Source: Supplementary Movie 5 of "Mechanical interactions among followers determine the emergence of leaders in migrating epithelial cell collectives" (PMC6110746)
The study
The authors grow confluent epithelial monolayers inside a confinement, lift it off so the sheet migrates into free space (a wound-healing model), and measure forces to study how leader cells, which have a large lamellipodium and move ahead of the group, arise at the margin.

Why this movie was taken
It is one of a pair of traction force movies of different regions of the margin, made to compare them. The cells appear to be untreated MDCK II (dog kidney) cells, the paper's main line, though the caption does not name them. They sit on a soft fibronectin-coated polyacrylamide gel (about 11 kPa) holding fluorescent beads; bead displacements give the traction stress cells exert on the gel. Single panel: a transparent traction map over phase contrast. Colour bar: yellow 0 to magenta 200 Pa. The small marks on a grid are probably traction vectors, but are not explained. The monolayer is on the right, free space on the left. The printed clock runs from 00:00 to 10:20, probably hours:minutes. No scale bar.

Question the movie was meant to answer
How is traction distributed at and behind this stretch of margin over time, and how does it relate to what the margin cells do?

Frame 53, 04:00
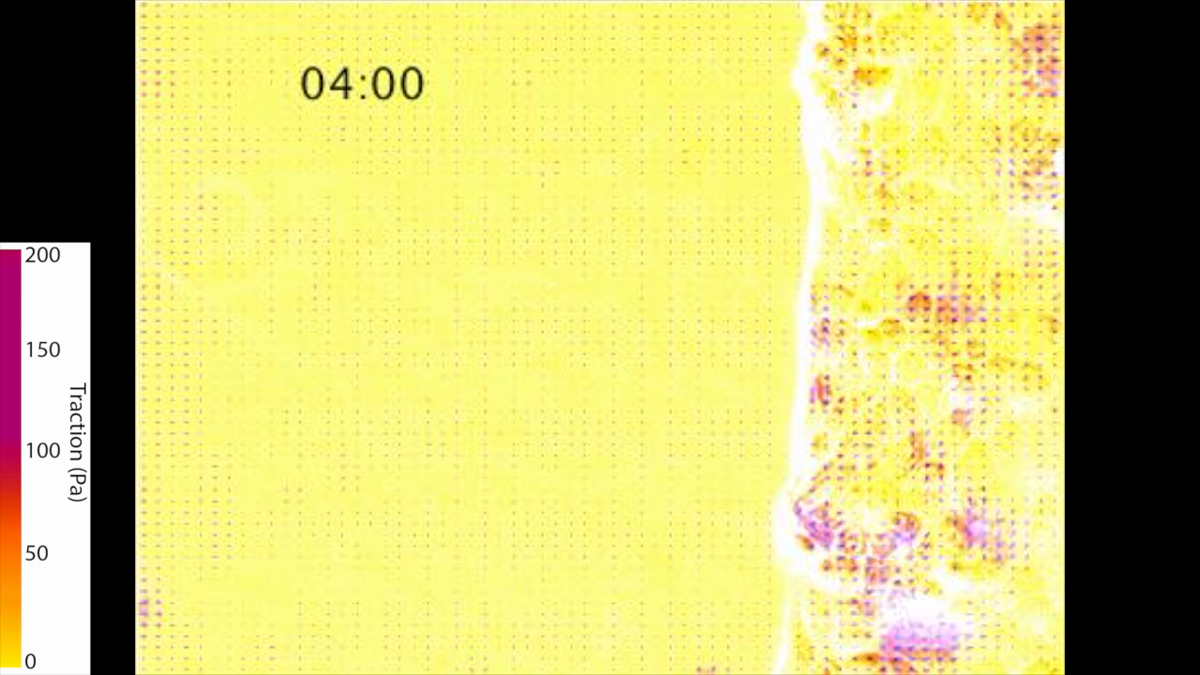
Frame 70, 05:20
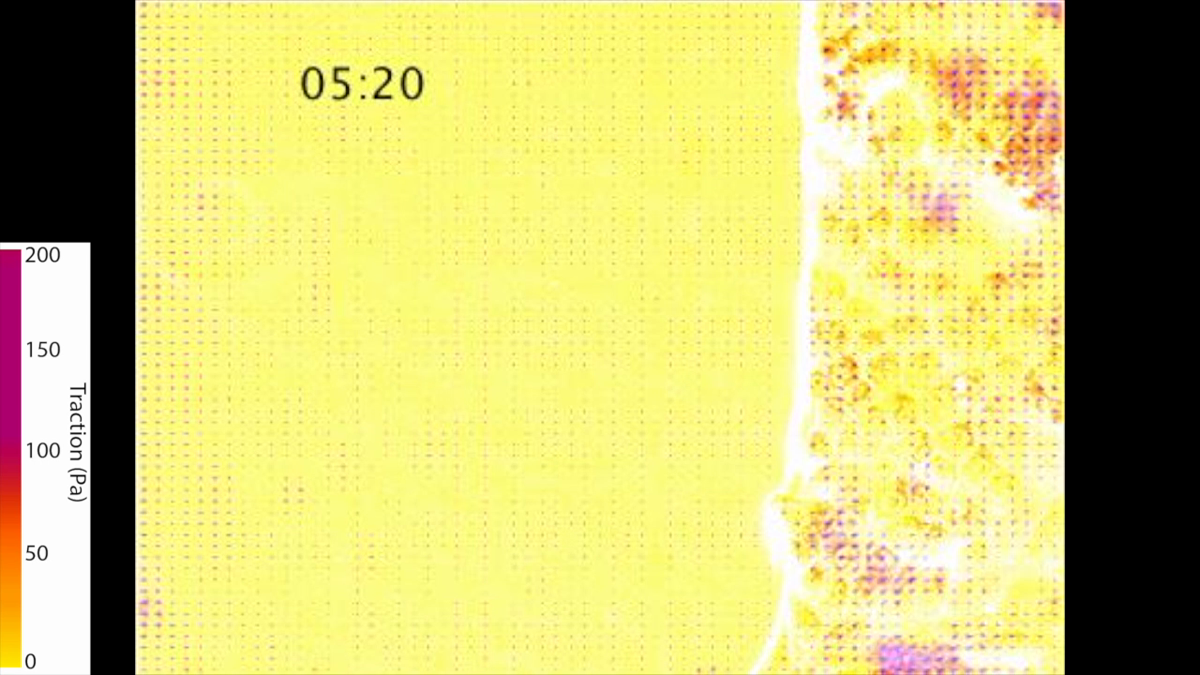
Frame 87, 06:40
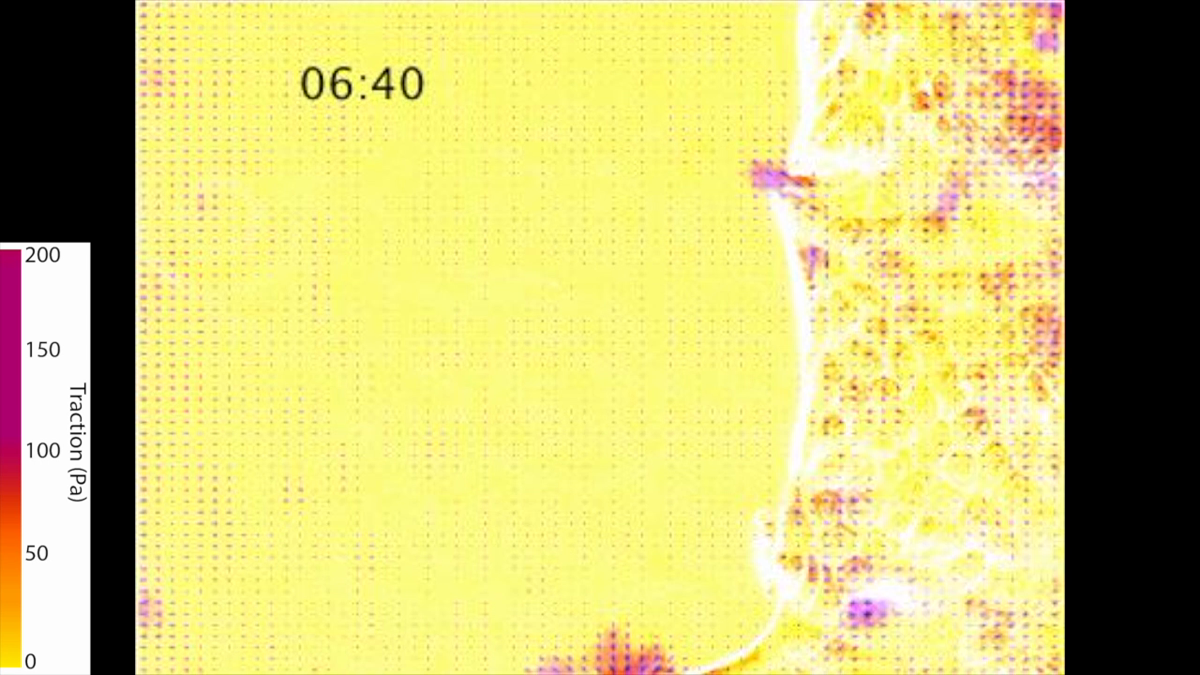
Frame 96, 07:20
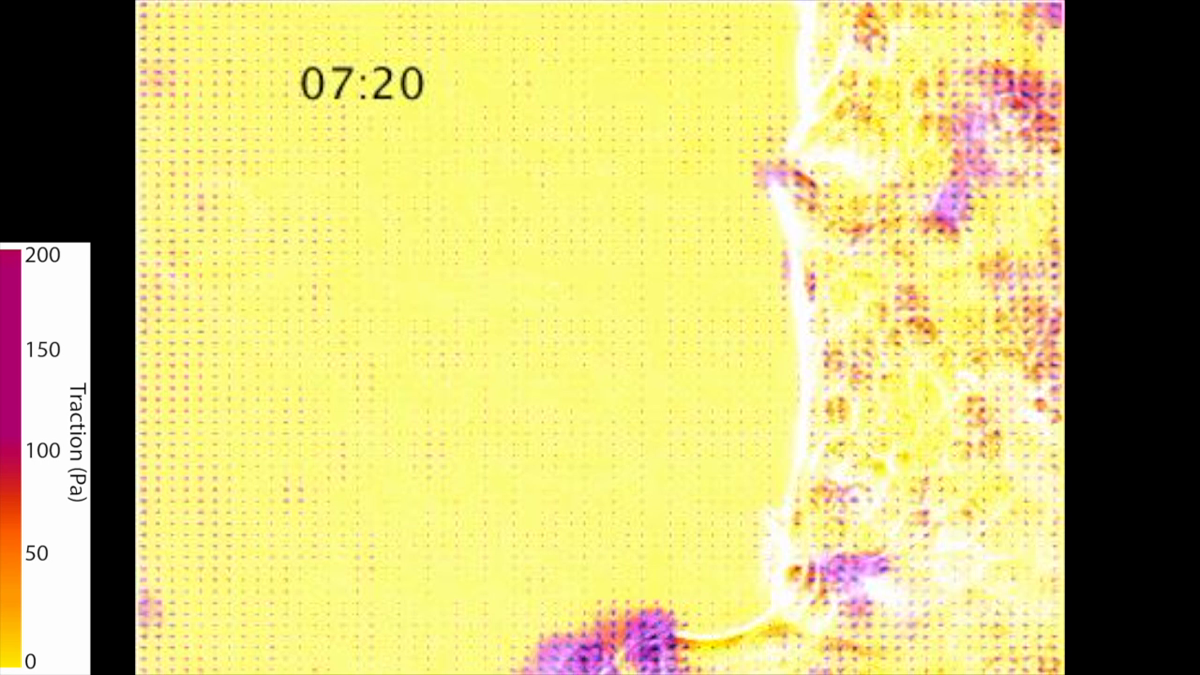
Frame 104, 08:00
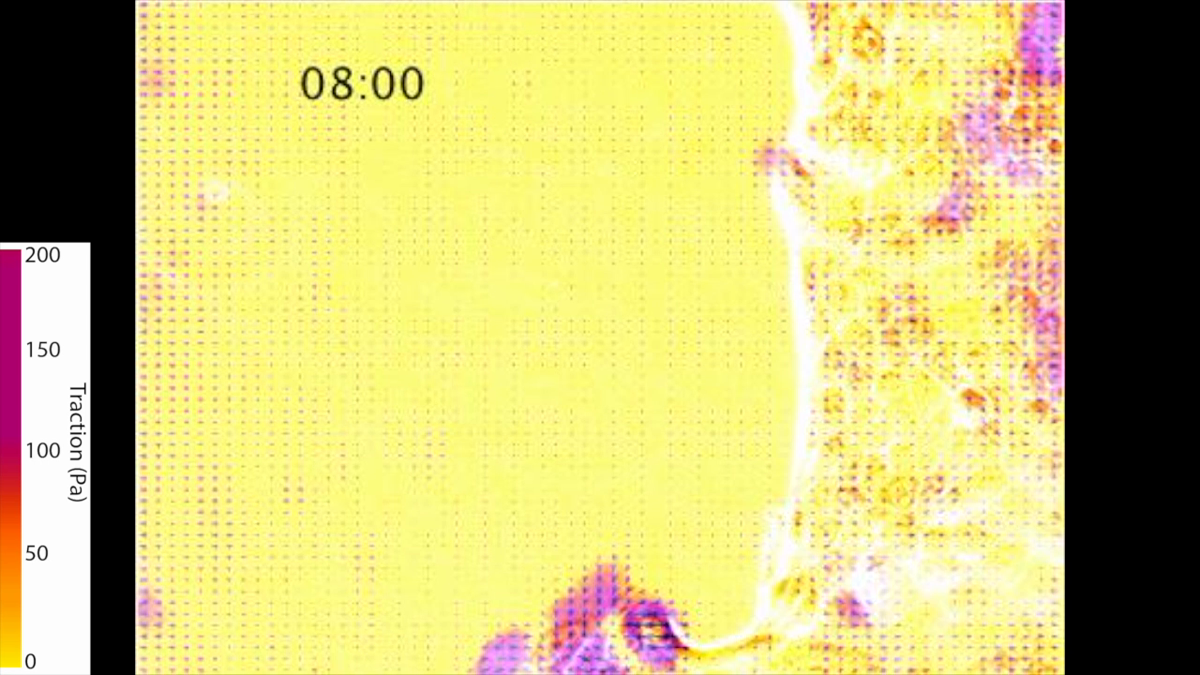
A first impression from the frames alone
Strong traction shifts forward from deep followers to the margin and then ahead of it in the hour before the finger. My summary said early strong traction here had gone more than an hour before the finger. The frames show a later episode I did not connect to it. A deep follower group grips at 05:20 and is broad at 05:40. At 06:00 it is replaced by a compact group closer to the margin, which is gone at 06:20. Traction ahead of the visible edge is faint at 06:00, grows at 06:20 and is strong at 06:40. This rear-to-front order in about 60 minutes is what a load handed through junctions from followers to an emerging leader could look like. It bears directly on the paper's question. That the patches are causally linked is inference: independent pulses sampled every 20 minutes would look similar, and the finger's origin is beyond the field.

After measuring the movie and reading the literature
Traction patches before a finger: no forward relay
Patches of cell pulling do appear in back-to-front order in the hour before a finger of cells enters the picture, but this is one event sampled five times, forward steps are no commoner than backward ones, and the front patch comes up from the bottom border of the picture, so the order does not show a force being handed forward.

The first reader saw pulling move from deep followers at 05:20, to cells near the margin at 06:00, to the gel ahead by 06:40, and asked whether load was handed forward to a leader.

What the claim needs cannot be tested here: the finger's origin is outside the field, images are 20 minutes apart, and there is one episode. Cause is therefore untested either way.

The patches are seen. Deep traction peaks at 05:40 and drops at 06:00 as a near-margin patch peaks; signal ahead of the margin starts weakly at 06:00 and grows, well above control gel.

Three things weaken the relay. First, the deep spot had a patch twice after 03:00, and only one of the two was followed by a near-margin patch; earlier, traction here passed from front to rear. Second, forward steps are not favoured: 9 forward and 8 rearward of 131 patch links in this movie, and 32 forward and 36 rearward of 294 in Movie 4 before its leader. Changes in deep traction do not predict near-margin changes 20 minutes later, although an injected relay is recovered. Third, the signal 'ahead' appears about 100 pixels in front of the visible margin, only in the last image rows, then climbs, as a finger coming from below would. The margin was also creeping outward before the deep patch, by 12 pixels up to 05:00.

Some measurements point the other way. At this site deep traction leads near-margin traction by one interval (change correlation +0.30), but that is a single series. Of 12 steep falls of deep traction in this movie, 2 coincide with a rise in front, against 22 of 558 intervals overall; without this episode it is 1 of 11. In Movie 4 follower traction halves over about 20 minutes just before the leader starts pulling, and comparable falls occupy only 25 of 360 window-times. There, near and deep followers fall together, so it is not a stepwise relay, but a handover to the leader is not excluded.

The paper reports raised traction behind future leaders and shows that pulling can induce protrusion. The text passages and figures opened show no rear-to-front sequence, and the searches found none.

Best reading: coincident follower patches and an off-field finger (about 70%); a true single relay about 8-9%. Nothing here contradicts the paper's general claim. A side point: this 'no leader' region contains a strongly pulling finger at its lower corner after 06:00, so that corner is a poor non-leader control.

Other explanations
1. Load handed through junctions from followers to an emerging leader (about 9%). For: order and timing; the adverse measurements listed with the best explanation; the paper's pulling experiment. Against: 1 of 2 deep episodes here had a sequel; forward and rearward steps balance in both movies; the last step enters from the border.

2. The off-field finger loads the followers, so cause runs finger to followers (about 13%). For: the margin was already creeping outward by 05:00 (12 px) and 05:20 (21 px), and the deep patch is strongest at the lower border. Against: the finger's start cannot be seen and no test here separates this from coincidence.

3. Traction reconstruction or display artefact for the whole sequence (about 5%). For: Supplementary Fig. 1 has a strip of high traction along the lower border over cell-free gel; the left border drifts from 0 to 17 in this movie; colour is hidden where phase is bright. Against: the control gel at the same lower border stays about 0 until 07:40, and the finger traction later tracks a visible finger. Near-white pixels reached at most 11% of the deep ROI around this time.

4. One cell group carrying its traction forward by moving (about 3%). The patch centre would jump 73 px in 20 min; the nearby margin moved about 5 px.

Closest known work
Nearest is the source paper, PMC6110746 (opened): same experiment; raised follower traction before leaders. What would be new, a stepwise rear-to-front order within an hour, is not supported here, so nothing new is left.
PMC10511242 (opened, passages): optogenetic RhoA activation in a sender cell evokes an active force response in receivers, in doublets and small tissues. Same idea of force passing between cells; no wound margin or leader.
PMC13290391 (opened, passages): HB-EGF makes active traction extend further from edge into bulk. Same kind of wound-assay traction; no sequence before a finger.
Seen in search only, not opened: PMC12377714 (front-to-rear EGFR-Ras-ERK propagation), PMC8548211 (ERK waves), PMC7235313 (model of a polarisation wave from the edge into the bulk).
No paper on a rear-to-front traction relay before a finger turned up in seven searches, which cover only openly licensed titles and abstracts.

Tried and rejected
- Patch links: forward and rearward balanced in Movie 5 and Movie 4.
- Strict deep-then-front rule: no excess of forward events in either movie.
- Lagged correlation of changes with row-shuffle null: nothing at +20 min in Movie 5; injected relay recovered. In Movie 4 it peaks at zero lag, 0.17.
- Correlation of levels at this site (0.41-0.55, deep leading) was set aside because both series decline slowly and the differenced series is mixed (+0.30 at one interval, -0.41 at four). This is a judgement, not a disproof.
- Deep falls against front rises: 2 of 12, or 1 of 11 without this episode, against 22 of 558; undecided.
- Bright-phase masking as the cause of patch loss: little near-white area.
- The edge finder fails on rows crossing the finger after 07:00 and at some times on row 600; those values were not used.
- The patches themselves are real in the map; 'not real' refers to a directed forward shift.

